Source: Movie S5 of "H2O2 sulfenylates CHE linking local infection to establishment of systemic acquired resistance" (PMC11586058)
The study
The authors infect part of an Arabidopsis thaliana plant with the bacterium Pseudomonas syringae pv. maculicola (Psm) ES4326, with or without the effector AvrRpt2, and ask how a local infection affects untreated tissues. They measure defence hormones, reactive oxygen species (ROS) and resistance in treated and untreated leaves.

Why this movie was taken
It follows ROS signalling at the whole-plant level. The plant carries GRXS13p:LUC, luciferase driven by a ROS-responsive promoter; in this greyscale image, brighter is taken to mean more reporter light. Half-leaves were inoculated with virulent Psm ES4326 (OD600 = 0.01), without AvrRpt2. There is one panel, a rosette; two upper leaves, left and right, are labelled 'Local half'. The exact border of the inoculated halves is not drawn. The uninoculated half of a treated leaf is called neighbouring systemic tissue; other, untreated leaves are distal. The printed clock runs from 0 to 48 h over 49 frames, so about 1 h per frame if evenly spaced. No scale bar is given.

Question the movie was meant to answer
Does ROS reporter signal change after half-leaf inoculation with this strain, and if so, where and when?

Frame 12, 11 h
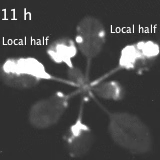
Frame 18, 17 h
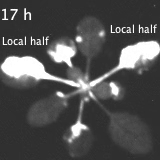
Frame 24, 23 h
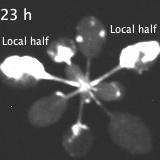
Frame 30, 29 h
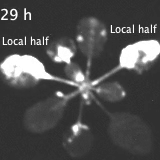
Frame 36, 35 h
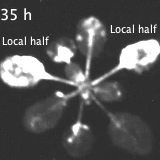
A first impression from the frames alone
The nearest uninoculated tissue responds hardly sooner than distant leaves, and from its outer side. Seen: the inoculated half is saturated by 11 h, and the petiole and core brighten by 10-15 h, yet the adjoining half stays comparatively dim until foci grow from about 30 h and merge by 34-35 h. Those foci lie toward the outer margin, with a dimmer strip nearer the midrib. Distal leaves rise steeply only a few hours later. Distance from infection therefore does not set timing. Inference: the midrib may block cell-to-cell relay, so the half receives a whole-plant signal, or the virulent bacteria may actively suppress or slowly enter it.

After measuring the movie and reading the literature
Half-leaf beside infection lights in two phases
In one infected plant, the untreated half of each treated leaf glowed near its border with the infected half at about 12-13 h, then brightened again from about 30 h, within an hour or two of one of three distant leaves.

Three decisive tests cannot be run: no mock reporter movie, no marked bacteria, no unclipped images. This is one plant, with two treated leaves and three distal leaves measured.

The reader saw a real late event. In the left leaf's uninoculated half, separate foci climb from 77 to 202 grey levels between 28 and 33 h and merge by 34-35 h. Shifting the measured region leaves onset at 30-31 h in nine of nine positions. But the half was not idle before. Over the distal leaves, its inner and middle zones gained 101 and 38 levels by 16-19 h, and the right leaf's second half gained 34-102 in three regions, all half complete at 13 h. The paper says the same: about 12 h for neighbouring and 20 h for distal tissue.

Some measurements favour the reader. The left half's outer and margin zones show no clear early excess (7 and -6); for them the late phase is the first clear response. No moving front is resolved in the first phase. And the near-border glow falls off much like light beside an untreated bright patch to 3 px, exceeding it only farther out, so scatter could supply much of it.

Two spatial claims change. The dim strip was bright earlier (181 at 17 h, 93 at 31 h). The main foci are mid-lamina and spread inwards and outwards, reaching the margin last.

In the second phase, both treated leaves' second halves rise at 30-33 h in most zones. The top leaf follows within 0-1 h, the lower two 4-6 h later. So 'hardly sooner' fits one of three distal leaves. A plant-wide amplification is a natural account, and the paper plots a two-stage distal salicylic acid rise, with a dip at 28 h and a second rise at 36 h, for the avrRpt2 strain (Fig. 1E). Local bacterial entry remains a strong rival.

The second neighbouring rise is absent in the only other half-leaf reporter movie, S3 (avrRpt2, where tissue collapses). The late distal rise appears in two of three regions of S6, and one of three in S3 and S4. Steps near 12, 24, 36 and 48 h recur across movies, probably light transitions given the 12 h cycle, an inference. They confound the 13 h half-rise and the lower-right leaf's 36 h onset, not the foci.

Timing and position are seen; cause is untested. What is left as new is small: a late focal rise in neighbouring tissue after the virulent strain, in one plant.

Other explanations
(a) Bacteria enter the second half and cause its foci (25-30%). For: virulent strain, discrete foci, late timing, declining strip beside them. Against: 3 of 3 distal leaves activate in the following hours, two along veins, and are unlikely all to be colonised. Test (marked bacteria) cannot be run.
(b) The midrib blocks relay, so the half waits for a whole-plant signal (10%). For: outer and margin zones show no excess over distal leaves until about 29-30 h, and foci are separated from the inoculated half by a dim strip. Against: inner and mid excess at 10-13 h in 2 of 2 leaves, mid-lamina foci, and border-outward filling in one leaf of S3 (avrRpt2). Test (vein cuts) cannot be run.
(c) Virulence suppresses near tissue (10%). For: S3 fills quickly without a plateau. Against: different plant and strain, strong collapse in S3; a weaker trigger suffices.
(d) Scattered light, clipping and light/dark steps: certain contributors. They could explain most of phase 1 (about 25% that they explain it all), since excess is confined to tissue near a clipped source and half-rises on a step. They do not explain the foci at 29-33 h, between steps. If so, the reader's 'hardly sooner' would be nearer the truth.
Percentages overlap because c and d can join the others.

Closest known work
Nearest: PMC11586058 (source; opened). Same movie; ~12 h neighbouring and ~20 h distal onset, amplification loop, and two-stage distal SA/NHP for avrRpt2. Left as new: a late focal reporter rise in the neighbouring half after the virulent strain, within 0-1 h of one distal leaf (1 plant, 2 leaves).
PMC12830360 (opened, keyword passages): JISS1::LUC, petiole ~3 hpi, adjacent leaves ~4 hpi after DC avrRpm1, none with virulent DC. Same leaf-to-leaf spread; different reporter, strain and hours.
PMC13491305 (opened, keyword passages): review; rings of SA and JA reporter around an ETI site, i.e. distance-dependent response. Different strain and reporters, no late phase in passages read.
PMC8667384 (opened, keyword passages): bioluminescent Pst; systemic colonisation after local inoculation left to future work; gives the test, not the answer.
PMC10069903 (abstract only): biphasic redox at 1 and 6 h to flg22; local and faster.
PMC7532762 (abstract only): virulent Psm ES4326 as SAR inducer; no imaging in abstract.

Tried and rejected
Scattered light for the early glow: similar within 3 px to an untreated bright patch, about 1.7x higher at 5-6 px; inconclusive as the source is clipped. Glare in air: near zero within a few px of the leaf. Leaf motion making the foci: rejected, onset 30-31 h in 9 of 9 ROI shifts. Moving front in phase 1: looked for, not found; raw half-rise runs margin to inner, and excess half-rise is 13 h throughout. Excess in outer and margin zones in phase 1: none clear (7, -6), which went against my first reading of a half-wide gradient. Display jump as cause of the distal rise: not sole cause, since the top leaf rises from 30-31 h; for the lower-right leaf (36-37 h) it cannot be separated. Outer-margin origin: rejected by onset map. Second neighbouring rise in S3: absent. Right-leaf ROI nearest its bright region (R_lowB) approaches the ceiling and gives no +40 onset; weak support.

